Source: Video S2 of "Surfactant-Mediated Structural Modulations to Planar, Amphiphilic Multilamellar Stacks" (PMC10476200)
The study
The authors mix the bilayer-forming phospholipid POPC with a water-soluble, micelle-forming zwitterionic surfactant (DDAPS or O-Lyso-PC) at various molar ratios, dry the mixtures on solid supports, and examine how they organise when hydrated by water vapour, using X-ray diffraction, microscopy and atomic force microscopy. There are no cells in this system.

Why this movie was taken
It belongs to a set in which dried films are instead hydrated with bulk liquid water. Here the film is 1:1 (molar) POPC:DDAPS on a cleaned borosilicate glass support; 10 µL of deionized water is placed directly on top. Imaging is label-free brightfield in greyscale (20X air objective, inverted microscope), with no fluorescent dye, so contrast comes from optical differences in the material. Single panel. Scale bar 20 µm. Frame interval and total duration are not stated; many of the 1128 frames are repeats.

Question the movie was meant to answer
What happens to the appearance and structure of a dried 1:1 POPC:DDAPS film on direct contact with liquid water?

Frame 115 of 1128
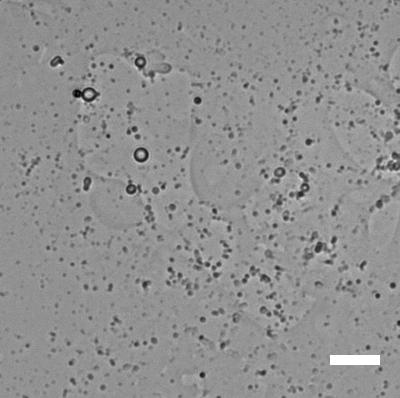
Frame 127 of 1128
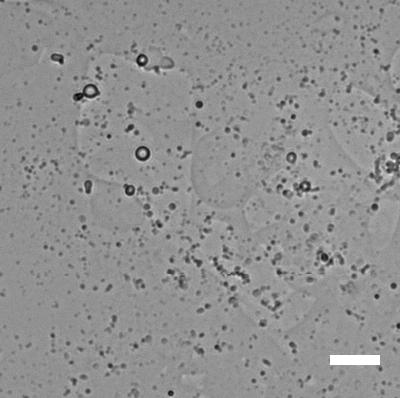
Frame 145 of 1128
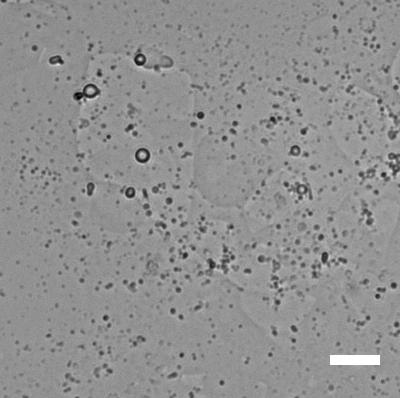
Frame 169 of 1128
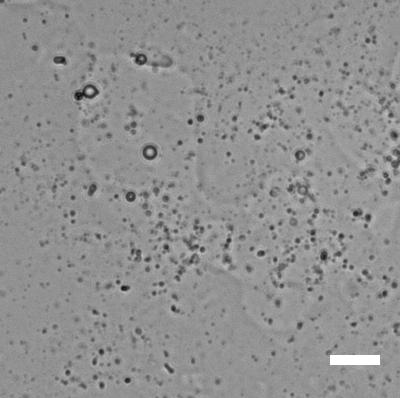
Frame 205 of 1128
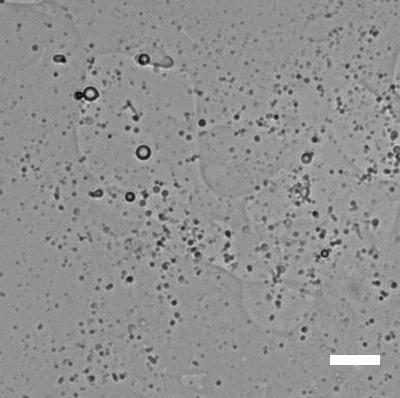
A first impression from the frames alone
Pocket changes from bodies around a clear centre to bodies crowding its interior. At about frame 115 shed bodies form arcs around a body-poor centre close to where the pocket outline is later traced. During frames 226-313 they stand mostly in columns along its sides. From roughly frame 740 onward, and clearly at 836-1126, a jostling group fills the interior and stays together. A shift from the rim to the interior is not explained by plain stickiness. Possible causes are bodies getting under or into a blister, the sheet sealing over them, a depletion-like force from DDAPS micelles pushing them into a recess, or budding inside a giant vesicle. That the frame 115 clearing and the later pocket are the same structure is inferred from position only.

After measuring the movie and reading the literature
Lipid specks cross in and out of patch
In one bright patch of a wetted lipid–detergent film the middle fills with specks late in the movie, but specks crossed its outline both ways (12 in, 8 out), so it is not sealed, although a weak hold on the specks is possible.

Two limits come first. This is one pocket in one movie, chosen because it filled, and the cause cannot be tested: there is no dye, no height information and no second pocket of this kind. Some measurements also lean towards capture of bodies, and are given below.

When water reaches the dried 1:1 POPC:DDAPS film it breaks into faint flat patches and hundreds of dark lipid bodies. The first reader proposed that bodies stood around the clear centre of one rounded patch and later crowded its interior, perhaps sealed in, pushed in by micelles, or budding inside a vesicle.

The place is real. The same bright outline is seen from frame 105 to 1101, and a fixed grain moves no more than about 2-3 px. The centre fills late: its dark area goes from 0.074 to 0.207 while outside stays near 0.11. But it was 0.166 before clearing, the rim keeps its bodies, and the core share goes from 0.28 to 0.45, to 0.33 and back to 0.42. Of 120 displaced outlines, 16% show as large a change in core share. The right column is inside the outline throughout.

Bodies cross the outline: 12 in and 8 out at a 5 px step, an ordinary rate against 200 displaced outlines (rank 0.56) and 100 density-matched ones (rank 0.77). A simulated 75% block would be noticed in 99% of outlines, a 50% block in only 54%. So a sealed compartment is contradicted, while a partly hindered rim is not excluded; the bottom edge had one crossing. Tracks sometimes jump between neighbours.

Against pure wandering: deep crossings ran 7 in and 2 out, a net inflow reached by 0.5% of displaced outlines; the late core count ranks 0.98; motion inside is slow, rank 0.09. Weak, reversible holding is therefore a fair rival. Depletion by micelles is one untested cause of it. Of 11 late centre tracks, three began outside the left edge; eight first appear inside, origin unknown.

My reading, inferred, is an open patch: early flow swept bodies into arcs, and later wandering, possibly with weak holding, refilled it. In S6 bodies line rounded patches whose interiors stay mostly clear; none of five movies showed the shift. The paper reports dissolution and floating particulate matter only. The proposed rim-to-interior switch with confinement is not supported, and scores low.

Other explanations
1. Sealing over, or bodies inside a closed blister or giant vesicle: about 3%. Came out against: 8 exits and 12 entries at 5 px, ordinary rate. Caveats: some circled tracks jump between neighbours in crowds; the only positive control is the simulated block, which detects a 50% block in just 54% of outlines, so a half-open rim is not excluded. The bottom edge had 1 crossing.

2. Weak holding of any cause, including micelle depletion into a recess: about 30% for any holding, about 4% for depletion specifically. For: net inflow at 7 px, late core count, slower motion. Against: core density was already high at 160-320, so no late onset; the crossing rate is not reduced. Depletion cannot be tested here: no micelle measurement or height.

3. Budding inside a giant vesicle: about 1%. Eight of 11 late centre tracks first appear inside, which budding would also give, but short broken tracks are common throughout (median 14 kept frames) and no enclosing vesicle is visible.

4. Focus change: about 2%. Outside dark area is flat, though the sharpness measure falls late.

5. Selection by eye: contributes to any reading. 7.6% of comparable sparse boxes fill as much.

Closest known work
Source PMC10476200 (passages opened): same experiment; reports floating particulate matter, not its arrangement or movement. Nearest other paper opened: PMC9097520 (passages opened): supported membrane patches on glass with circular or heart shapes; similar rounded patches, but made by vesicle fusion, with no surfactant and, in the passages read, no loose bodies over them. PMC10035035 (passages opened): detergent solubilization of vesicles, in suspension. PMC12735085 (abstract only): a peptide acts first at POPC patch edges. What would be left as new is only that bodies net-accumulate over one patch of a dissolving film, from 9 deep crossings; too little to claim. The searches were limited to open papers.

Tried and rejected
The larger lobe at lower right (x 240-300, y 280-340) was looked at first and rejected: it does not match the stated size or the frame 115 clearing. The first crossing script returned no printed output and was replaced. The 3 px test counts bodies hovering on the line, so 5 and 7 px versions were added. My first report treated the inward lean at 7 px as too small to matter; compared with displaced outlines it is unusual (0.5%), so weak holding was raised from a side remark to a real rival. An approximate ellipse on the central round sheet, tried as a real barrier, gave 15 crossings (4 in, 11 out), 1.91 per 1000; it was drawn roughly and is not a proven barrier, so it is no positive control. Every second file frame was kept; no kept pair was identical, so near-repeats were not removed.

